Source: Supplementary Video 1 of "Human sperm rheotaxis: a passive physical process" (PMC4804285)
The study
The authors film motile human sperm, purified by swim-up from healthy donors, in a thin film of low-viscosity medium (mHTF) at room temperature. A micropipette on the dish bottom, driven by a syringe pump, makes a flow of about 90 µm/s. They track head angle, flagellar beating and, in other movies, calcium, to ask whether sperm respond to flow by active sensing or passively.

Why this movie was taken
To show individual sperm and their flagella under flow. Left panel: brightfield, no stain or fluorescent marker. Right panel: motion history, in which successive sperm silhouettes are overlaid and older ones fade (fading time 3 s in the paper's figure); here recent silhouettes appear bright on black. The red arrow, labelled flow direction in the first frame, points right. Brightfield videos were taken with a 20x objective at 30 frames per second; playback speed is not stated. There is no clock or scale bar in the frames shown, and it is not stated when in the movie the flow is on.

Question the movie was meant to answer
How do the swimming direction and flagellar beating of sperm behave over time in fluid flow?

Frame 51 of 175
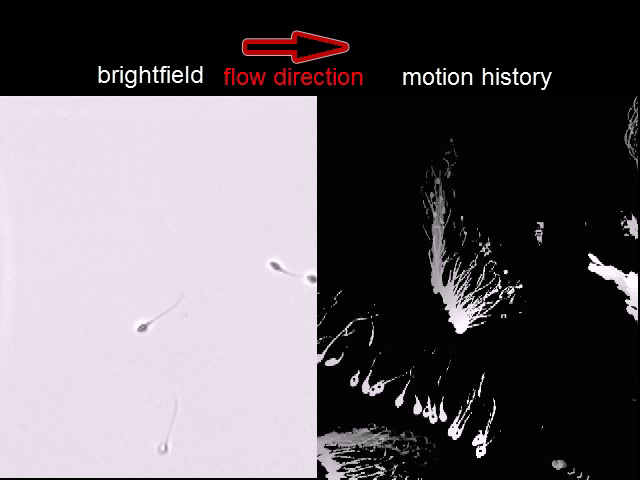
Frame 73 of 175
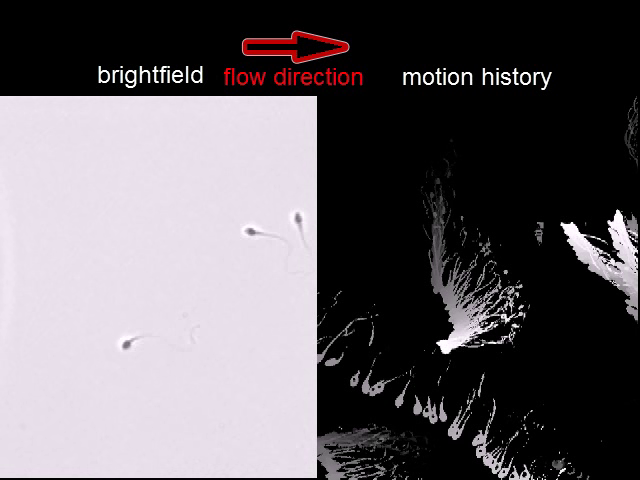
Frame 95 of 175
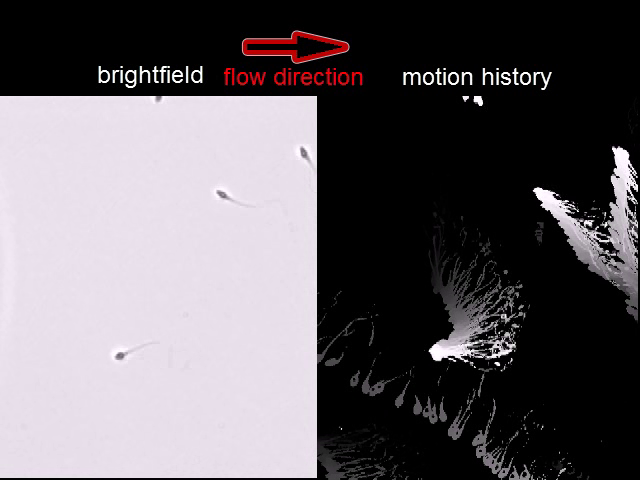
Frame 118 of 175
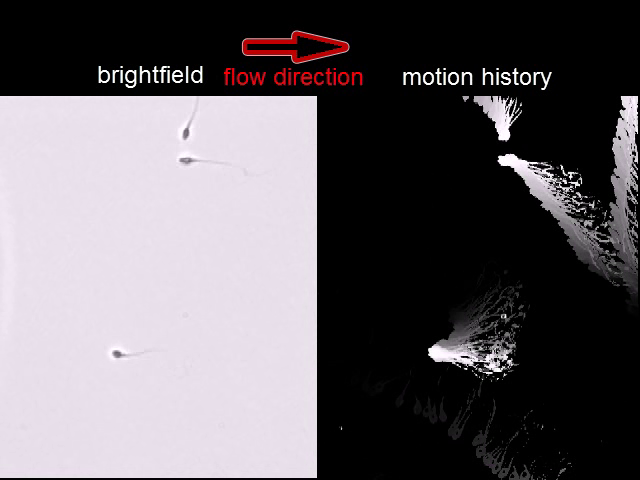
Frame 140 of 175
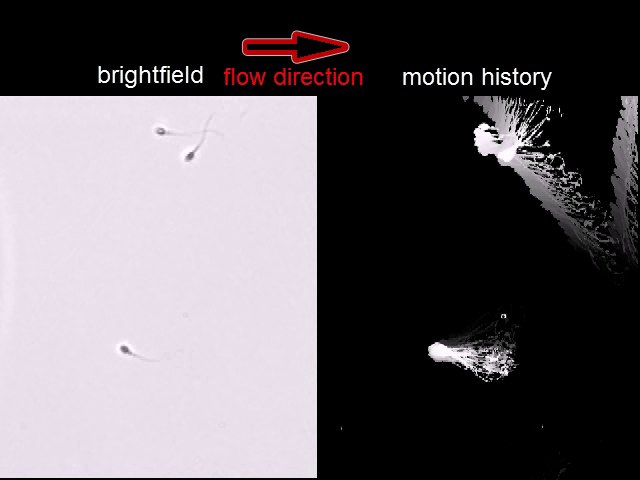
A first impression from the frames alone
Three sperm lean to the same side of the upstream axis, one after turning past it: possible chiral side bias in rheotaxis. Seen: the formerly crosswise cell does not stop at upstream. Its mean tail direction crosses the axis, and by about frames 125-145 its head leans toward the opposite side from where it began. The leader and its neighbour lean and travel toward that same side for most of their time in view. The notes attribute such leans to flow fanning out from the pipette, but the leader's lean runs against a simple fan. Established: the human sperm beat has a chiral component, and transverse motion during rheotaxis has been linked to it in other work. Inference: a shared handed bias could explain the overshoot and the two cells near the downstream edge better than a fan does. The newcomer leans the other way but may not have finished turning. With so few cells, this could be chance.

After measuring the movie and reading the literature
One sperm's overshoot matches the spreading flow
One of three sperm turns about 14 degrees past the drawn flow axis but appears to face its own local, oblique current, while the two others lean the same way against the current for reasons this movie cannot settle, so a shared handed bias is not shown.

When flow starts, sperm swimming across it are turned upstream. The first reader saw one cell turn past upstream and two others lean to the same side, and suggested a handed bias. What would test that, beads for local flow, flow reversal and recorded rolling, is absent here; and fanning, my preferred account for the first cell, fails for the other two.

The overshoot is real. Cell A goes from -90 deg through zero near frames 75-85 to +15.8 deg (95% interval 13.0-19.0) in frames 111-150, head and tail agreeing. The others differ. The leader's lean peaks near +41 and falls to +6.5 by frames 135-156. The neighbour swims at 65-76 deg and never approaches upstream. The newcomer relaxes from -80 to -18 on the other side.

The flow is not parallel to the arrow. At onset, debris low in the field moves 27 deg downward, and a swept cell is carried 14-25 deg downward after its swimming is subtracted. A fast blurred object in the upper field moves 9 deg upward. These three point to a current that spreads from the pipette, though two may lie in faster layers.

For 1 of 3 leaning cells this is enough. A is stationary in frames 91-140 (0.09 px/frame, 3.1 before flow), so the current must oppose its swimming, which puts it 8-9 deg downward at any plausible speed, against a lean of 10.4. That agreement follows largely from being stationary; the tracers' matching side is the independent support. Against it, A's lean grows from 4 to 15 deg at one place, which a steady fan does not predict.

For 2 of 3 cells it is not enough. The leader and neighbour lean against the fan. The leader's lean fades in slower inferred flow, which I read as an unfinished turn; the neighbour is unexplained. Contact, entry direction and chirality all remain possible.

In the one other flow movie, two tracks end near +40 and four between -9 and -20. No shared side appears, but many cells were still turning, and lean against height there runs opposite to simple fanning, so it supports neither account.

The paper, read in full with Figures 1-5, treats flow as parallel to the image axis and reports no overshoot or side bias. Chiral transverse drift of human sperm is already published with large samples (PMC4031982). What remains is a caution about this movie's flow, not a new behaviour.

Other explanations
1. Chiral transverse bias, about 0.15 as the cause of all three leans, about 0.3 as a contributor in B or C. For: published for human sperm at low viscosity (PMC4031982); 2 of 3 cells lean against the fan, B by about 39 deg if the 9 deg upward tracer in its region applies. Against: A shows almost no lean to its local flow; B decays; D and most near-axis S2 cells are on the other side. Not tested.
2. A temporarily stuck to the glass, tail as weathervane (about 0.1). For: still for about 50 frames. Against: it keeps beating and later swims off. It would still point along local flow.
3. Cell contact: B-C heads 29 px apart at frame 44 and 39 px near 70; B-D 17 px at 128. Could explain C's jump from 45 to 75 deg and disturb B; not needed for A.
4. Entry direction by chance: B is first seen already leaning positive, and C at +45-54 once it is clearly in view. Cannot be excluded with two cells.

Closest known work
PMC4031982 (Kantsler et al. 2014; passages opened): human sperm swim diagonally upstream, with a substantial transverse velocity at low viscosity attributed to beat chirality; sharp U-turns on flow reversal. Same: species, low viscosity, proposed cause. Different: controlled channels and large samples; here a fanning pipette flow and a few cells. What is left as new: only that this movie's flow fans and that one cell's overshoot matches it, a caution for reading the movie rather than new biology.
PMC4804285: source paper, opened in full.
PMC8387022 and PMC10729817: seen only as search results, not opened.

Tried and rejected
First tail-angle measurement used a median background with a ghost of slow cell A and gave false leans near -45 deg; replaced. Lean rate against lean was too noisy to find a zero crossing. In S2, lean against image height gives Spearman -0.47 per track (p=0.06), -0.50 per window (p=0.003): opposite in sign to simple fanning. It is confounded by entry direction and mis-signed tails, but it counts against my reading, and S2 does not confirm the fan. Drift of slow S2 cells at the top is rightward and upward, as in a fan, yet tracks 22 and 27 there lean positive, against it. Inferred flow direction at B runs from -13 to +10 deg (frames 41-80) for swim speeds 2.8-4.0 px/frame, and flow inferred at D reaches -43 to -67 deg, steeper than any tracer, so the upper-field cell-based estimates are unreliable. After frame 148 inferred flow direction at A is undetermined (-156 to +4 deg).

